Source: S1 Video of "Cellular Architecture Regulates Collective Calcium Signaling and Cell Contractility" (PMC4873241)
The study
The authors culture human umbilical vein endothelial cells (HUVEC) in different arrangements (individual cells, monolayers, self-assembled capillary-like networks on Matrigel, and plasma-lithography micropatterned networks), add histamine, and use calcium imaging and computational modelling to ask whether cell arrangement matters for calcium signalling and contraction.

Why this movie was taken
It is the recording of individual cells, seeded sparsely (about 100 cells/mm2), for comparison with the other arrangements. Cells are loaded with Fluo-3/AM, a dye reporting cytosolic calcium (shown in grey, brighter when calcium is higher), and treated with 5 µM histamine applied by pipette. No gap junction blocker is mentioned for this movie. Single panel, epifluorescence, field of view 860 by 688 µm (about 1.8 µm per pixel). Frames are about 1 s apart; the stated duration is 250 s (the file has 241 frames). No clock or scale bar is visible in the first and last frames, and the exact frame of histamine addition is not stated.

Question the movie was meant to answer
How does cytosolic calcium behave over time in individual endothelial cells exposed to histamine, and does it differ from cell to cell?

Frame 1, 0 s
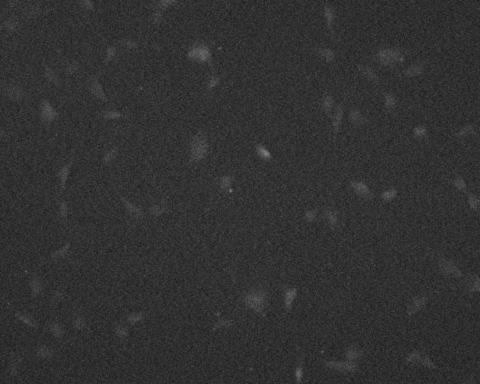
These are human umbilical vein endothelial cells, seeded so sparsely that most lie alone, with bare substrate between them and little chance to share calcium or IP3 through gap junctions. A few sit close together in pairs or small clusters and might touch, which this dye cannot settle. In endothelium generally, histamine binds H1 receptors, and Gq and phospholipase C then make IP3, which opens IP3 receptors on the endoplasmic reticulum. Store release and then calcium entry across the plasma membrane raise cytosolic calcium, while SERCA and plasma-membrane pumps bring it down; the balance can give a single spike, a plateau or oscillations. Calcium-calmodulin activates myosin light chain kinase, linking the signal to contraction. The experiment asks what each cell's own machinery does with 5 µM histamine, and how much cells differ.

The population now looks at rest: nearly all cells are only slightly brighter than background, as expected when pumps hold cytosolic calcium low, so histamine has probably not yet acted. A few cells, notably a compact one near the centre, are brighter. That could be higher resting calcium or spontaneous activity, but Fluo-3 brightness also rises with dye loading and cell thickness, so only each cell's change over time will tell.

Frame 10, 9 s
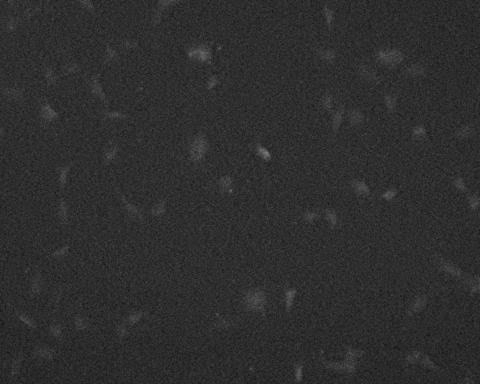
The cells stay at rest: over these 9 s no cell shows a calcium rise that stands out from frame-to-frame noise, so release from stores and pump removal appear balanced in each. Either histamine has not yet reached them or receptor signalling has not yet built enough IP3 to trigger release; the frames cannot separate these.

The compact cell near the centre stays steadily brighter than the others, with no rise and decay. That weakens the idea that it was caught in a brief spontaneous calcium spike, and favours a lasting difference such as more dye, a thicker cell body or higher resting calcium. The slight overall dimming includes the background, so it need not mean that calcium fell. These seconds give each cell its own baseline for judging later responses.

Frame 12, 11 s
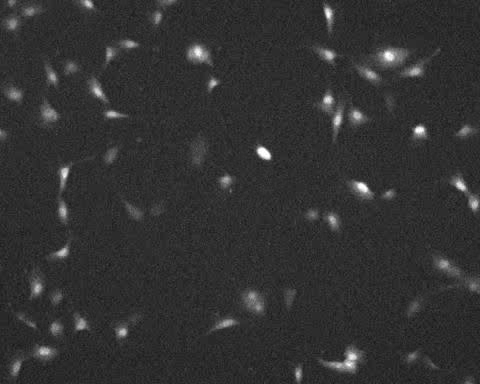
Histamine has most likely reached the cells: within about 2 s most go from rest to a strong cytosolic calcium rise, although the flow from pipetting could itself add a stimulus. A scattered minority lead at 10 s, including the large cell among the upper-right group and an elongated cell far across the field, and most others follow by 11 s. Cells toward the upper side of the field tend to rise first, but by less than 1 s on average, and this trend explains only a small part of the spread. Early responders in separate places, with bare substrate between them, argue against a wave passed from cell to cell. More likely histamine sweeps the field almost at once and each cell adds its own delay, set by receptor number and how fast IP3 reaches threshold. A jump within a second suggests regenerative release, with calcium sensitising IP3 receptors, though calcium entry may contribute.

The bright compact cell is still flat at 10 s, then surges, so its calcium had not been near the dye's ceiling. A few cells, such as the broad one to its left, stay near baseline: late or unresponsive. Thin processes now appear because their dye brightens, not through growth; no contraction is evident yet.

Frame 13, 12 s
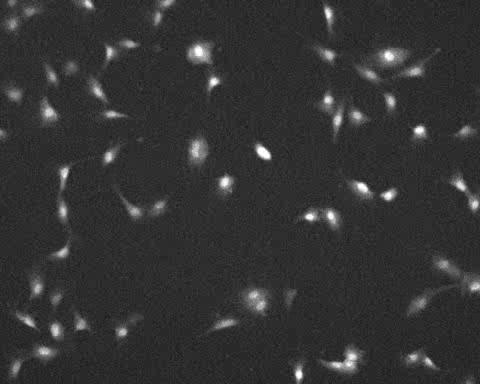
The late cells now fire, so the first calcium rise has become nearly population-wide within about 2 to 3 s. The broad cell left of the bright compact one jumps from near baseline to a strong signal, so it was late rather than unresponsive. The lowest cell of the upper-right group and a long cell at lower right do the same. Cells that rose earlier level off or still climb a little, and hardly any dims, so calcium supply is at least keeping pace with pumping. Two cells are still near baseline: a faint one near the bottom centre and a dim one beside a small round cell at lower left.

In a close pair right of centre, the dimmer cell catches up with its brighter neighbour. Coupling could do this, but isolated cells are equally late, so a private delay suffices. Several cells are brightest over the probable nuclear region, where calcium may enter the nucleus or the cell is simply thicker. The compact cell looks saturated, hiding its true peak.

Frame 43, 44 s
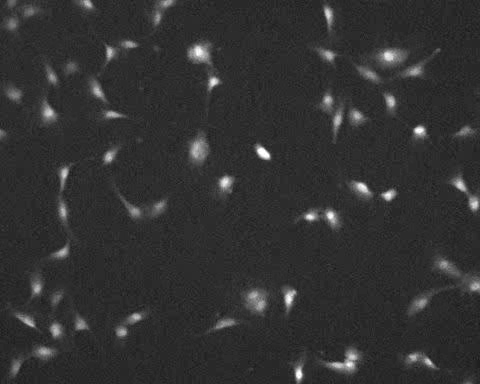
The cells now hold most of the calcium signal they raised: instead of a brief spike, most settle onto a high, slowly falling level, and by 44 s the typical cell has lost about 15% of its rise. The broad cell near the bottom centre dims about as much as the rest. Pumps should clear a single burst of store release faster than this, so continuing IP3-driven release plus calcium entry, probably store-operated, likely nearly balances removal. Fluo-3's high affinity may also hide part of the decline, and in the compact central cell clipping certainly could. No cell shows clear oscillations.

The last two laggards fire at about 14 to 15 s. The faint cell near the bottom centre was simply late; it rises strongly and stays high. So does the dim cell beside a small round one at lower left. Their neighbours were already high seconds earlier, so any coupling was weak or slow; private thresholds explain the delay more simply. Thin processes show better as their dye brightens, but cell outlines reveal no clear contraction.

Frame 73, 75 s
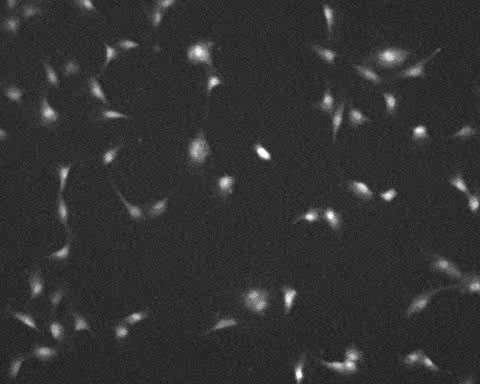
The cells remain at raised calcium, which declines only gently over these 31 s: the typical cell goes from about 85% to 79% of its rise. No cell falls sharply or fires a second spike, so calcium supply still nearly matches pumping more than a minute after the response began. The slow sag probably reflects receptor desensitisation, falling IP3 or partly emptied stores, with bleaching or loss of Fluo-3 adding to it. Bleaching alone does not suffice, because a few cells, such as the one at the right edge and the broad cell left of the compact one, dip by about 35 s and regain 5 to 9% of their rise by about 60 s, while others fall smoothly. Such small rebounds suggest renewed release or entry as stores empty. The compact central cell still looks saturated, so its steadiness says little.

Thin processes fade as well, such as the long one below the triangular cell at upper centre. They hold little dye, so a small loss of signal can hide them; this need not be retraction. The long process of the elongated upper-right cell still ends in the same place, and cell bodies keep their outlines, so sustained calcium has not yet produced visible contraction at this resolution.

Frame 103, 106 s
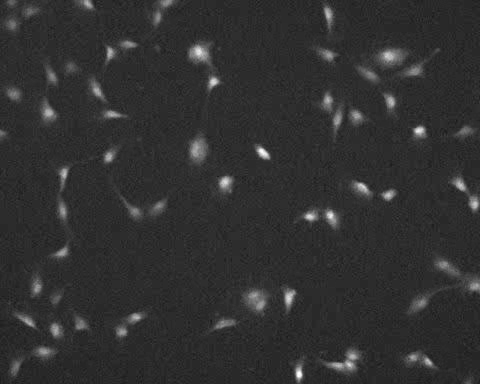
The cells continue to lose calcium gradually, with no second spike or abrupt drop: the typical cell falls from about 79% to 70% of its rise. The pace now differs from cell to cell. The small cell right of centre, beside a larger neighbour, drops from about 84% to 61%. The compact central cell has also begun to fall, from about 85 s, and its clipped core has almost gone, so its true loss may have started earlier behind the saturation. Such differences suggest that each cell sets its own balance of calcium supply and removal, although bleaching or dye loss could add a shared part. About 95 s after the first rise, entry across the plasma membrane probably still sustains much of the signal, since stores alone should be running down.

The long process below the triangular cell is still faintly there, reaching toward the broad cell below, so its fading was loss of signal rather than retraction. Contact there is possible, but the dye cannot show coupling. Cell outlines still give no clear sign of contraction.

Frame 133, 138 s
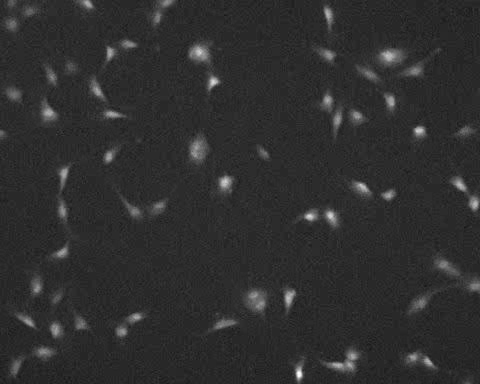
The compact central cell, lying alone to the right of the broad cell, now loses its whole response. Its decline, already under way at 106 s, steepens after about 110 s and brings it by 132 s to about its resting brightness, where it levels off. Bleaching cannot explain it, because neighbours under the same light fall far less: the typical cell goes from about 70% to 61% of its rise.

The likeliest reading is that calcium entry or IP3-driven release has shut down, so SERCA and plasma-membrane pumps have won. Fluo-3 leaking through a damaged membrane would probably carry on below the resting level, and the stop at that level makes it less likely. If calcium is indeed back at rest, this cell has also lost little dye, so bleaching probably explains only a small part of the decline elsewhere. Its outline fades in place without rounding or shrinking, so contraction is not the cause.

Its nearest neighbours do not fall with it. The small paired cell right of centre does keep dropping, to about 40% of its rise, but smoothly. Isolated cells thus differ in how they end a response.

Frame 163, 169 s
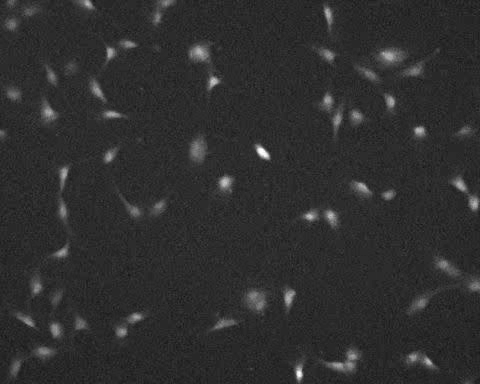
The compact central cell fires again: its calcium stays at rest until about 156 s, creeps up for a few seconds, then jumps between about 161 and 164 s to nearly 90% of its first rise, and is still high at 169 s. So strong a signal needs plenty of retained Fluo-3, which argues strongly against dye leakage as the reason for its fade. The fade was most likely true calcium removal.

Histamine is presumably still present, so a likely cycle is that SERCA refilled the stores and IP3 receptors recovered from inactivation until release became regenerative again. A slow creep before an abrupt rise fits this, as calcium sensitises IP3 receptors, though sudden calcium entry, even through a fresh membrane injury, is possible.

No neighbour fires with it across the bare substrate, so the trigger is probably its own. The cell at the right edge, touched by the long process of the lower-right cell, is meanwhile falling unevenly, with small upswings near 153 and 169 s that its neighbours do not share; these look like weak, private oscillation. The broad cell left of the compact one drops from about 55% to 39% of its rise, while most others sag slowly. Identical histamine thus leaves individual cells in different calcium modes, still without visible contraction.

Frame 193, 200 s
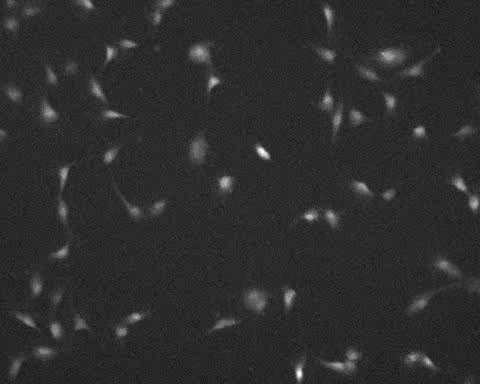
The cell at the right edge, at the tip of the long process of the lower-right cell, now loses nearly all that remains of its response. It had already fallen, with small upswings, to about 40% of its rise; after the upswing at 169 s it drops to near its resting level by about 183 s and stays there to 200 s. Its faint body remains in place, and bleaching would not single it out, so pumps have probably overtaken a fall in calcium release or entry. Rapid dye loss remains possible; a later rise would argue against it.

The long cell whose process reaches it, and the cell just above, keep their raised calcium. Apparent contact therefore does not force cells to share a calcium state, so any coupling there looks weak.

The compact central cell stays high at least 36 s into its second rise but is already easing, from about 87% to 71% of its first rise. It has thus switched back to a sustained, slowly declining state rather than a brief spike; this could be one slow cycle, but repeated oscillation is not yet shown. The small paired cell right of centre has sunk to about 20% of its rise without any step, a simple gradual recovery. Most other cells sag only slightly, without visible contraction.

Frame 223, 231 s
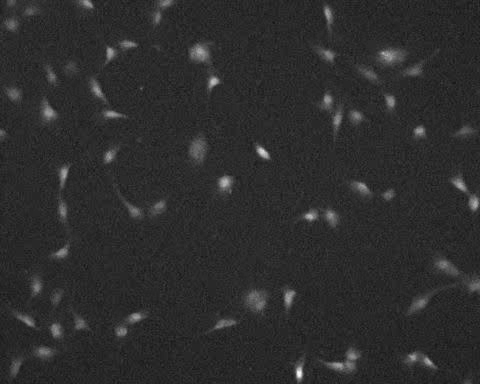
The cell at the right edge, at the tip of the long process, fires again: its calcium is low at 200 s, starts up at about 202 s and peaks by 205 s at more than half its first rise. It then loses over a third of that peak within about 8 s and settles at a lower level, so this response is a spike followed by a shoulder, unlike the compact cell's slow decline. Dye loss as the reason for its earlier drop now looks unlikely, since a cell that had lost its Fluo-3 could not brighten this strongly. As in the compact central cell, stores have probably refilled and IP3 receptors recovered until release became regenerative again, though a burst of calcium entry could look similar.

The long cell touching it and the cell just above show no matching jump, so this trigger also appears private. The compact cell goes on easing gradually from its second high state, to about 54% of its first rise. After its earlier swings, the right-edge cell's new spike favours irregular calcium oscillation; the compact cell, with one fall and one return, has not completed enough cycles to prove it. Most others decline slightly, without clear contraction.

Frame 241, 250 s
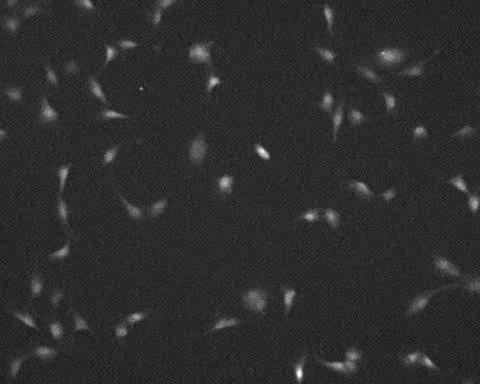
Most cells end the recording with calcium still raised, though much less than at first: about four minutes after the response began the typical cell keeps roughly half its rise and now changes little over these 19 s. Supply and pumping are therefore again almost balanced, at a lower level, and bleaching may account for part of the loss. The range is wide: one cell at the lower edge keeps about 70%, while the small paired cell right of centre keeps about 14% and is nearly back at rest.

The compact central cell stays high at least 86 s into its second high state and brightens slightly again from about 230 to 245 s, so its cycle remains incomplete. The right-edge cell dips at about 238 s, rises at 242 s and falls again by 250 s. With its earlier swings and spike, this suggests irregular oscillation, at intervals of roughly 16 to 40 s, in one cell. Neither cell's neighbours follow.

Overall, individual cells share a nearly synchronous first rise, probably because histamine arrives almost together, then differ: most decline gradually from a high level, by very different amounts, while these two switch off and on at their own times. Private differences in IP3 signalling, store refilling and calcium entry could explain this. Cell outlines show no clear contraction, and most cell bodies move by less than about 1 µm, though weak tension would be invisible here.

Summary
Histamine most likely drives these endothelial cells through H1 receptors, Gq and IP3 to release stored calcium, while calcium entry sustains the signal and pumps oppose it; Fluo-3 shows only the net result. The cells rest until about 9 s. Scattered cells then rise at 10 s, most by 11 to 12 s, and the last two laggards at 14 to 15 s. Early cells are separated by bare substrate, with only a weak trend across the field, so histamine probably arrived almost together and each cell added its own delay. Calcium then declines gradually rather than spiking: the typical cell keeps about 85% of its rise at 44 s, 70% at 106 s and half at 250 s, with a range of 14 to 72% at the end. Bleaching may add to this, but probably not much, because the compact central cell returns to about its resting brightness and stops there. That cell falls from about 85 s, reaches rest by 132 s, and fires again between 156 and 164 s. The right-edge cell falls unevenly, reaches near-rest by about 183 s, and spikes again between 200 and 205 s. Cell outlines show no clear contraction, but weak tension would be invisible.

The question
The movie answers this largely. Individual cells share a steep, nearly synchronous first rise (half-rise at about 10 to 12 s in all but two cells) followed by a sustained, slowly falling phase. They differ in delay, in how much of the rise is lost (the small paired cell right of centre sinks almost to rest, a cell at the lower edge keeps about 70%), and in whether calcium falls and rises again (the compact cell and the right-edge cell). Clear repeated oscillation is rare: only the right-edge cell, with upswings near 153, 169, 204 and 242 s, supports it. This agrees with histamine-treated HeLa cells, where sparse cultures mostly gave transient and sustained rises and dense ones oscillated (PMC4580325). Fluo-3 is uncalibrated and saturates in a few cells early on, so absolute calcium cannot be compared between cells. No sparse culture without histamine was available, so an effect of pipetting is not excluded.

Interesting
1. Two cells drop to near rest for about 20 to 25 s, then abruptly fire again. The compact cell creeps up for a few seconds before its jump. This could be store refilling and IP3 receptor recovery, or renewed calcium entry. I am confident of the switching, much less of the mechanism. Test with longer recordings in calcium-free medium, with and without a SERCA inhibitor.

2. The right-edge cell swings, falls and refires while the long cell that seems to touch it, and the cell just above, stay steadily raised. Coupling may be absent or too weak to impose one state. I am fairly sure they behave independently, but not that they touch. Test with connexin and membrane staining, dye transfer, and uncaging IP3 in one cell.

3. The broad cell near the bottom centre shows no patches at rest, but from the first rise two central patches are about twice as bright as the area around and between them, and they stay so, slightly weaker, to the end. A contrast that appears only with calcium argues against thickness alone. The patches may be two nuclei, in one cell or in two overlapping cells, where the dye responds more strongly or calcium is higher. I am unsure which. Test with confocal imaging, a nuclear marker and a ratiometric or nuclear-targeted sensor.

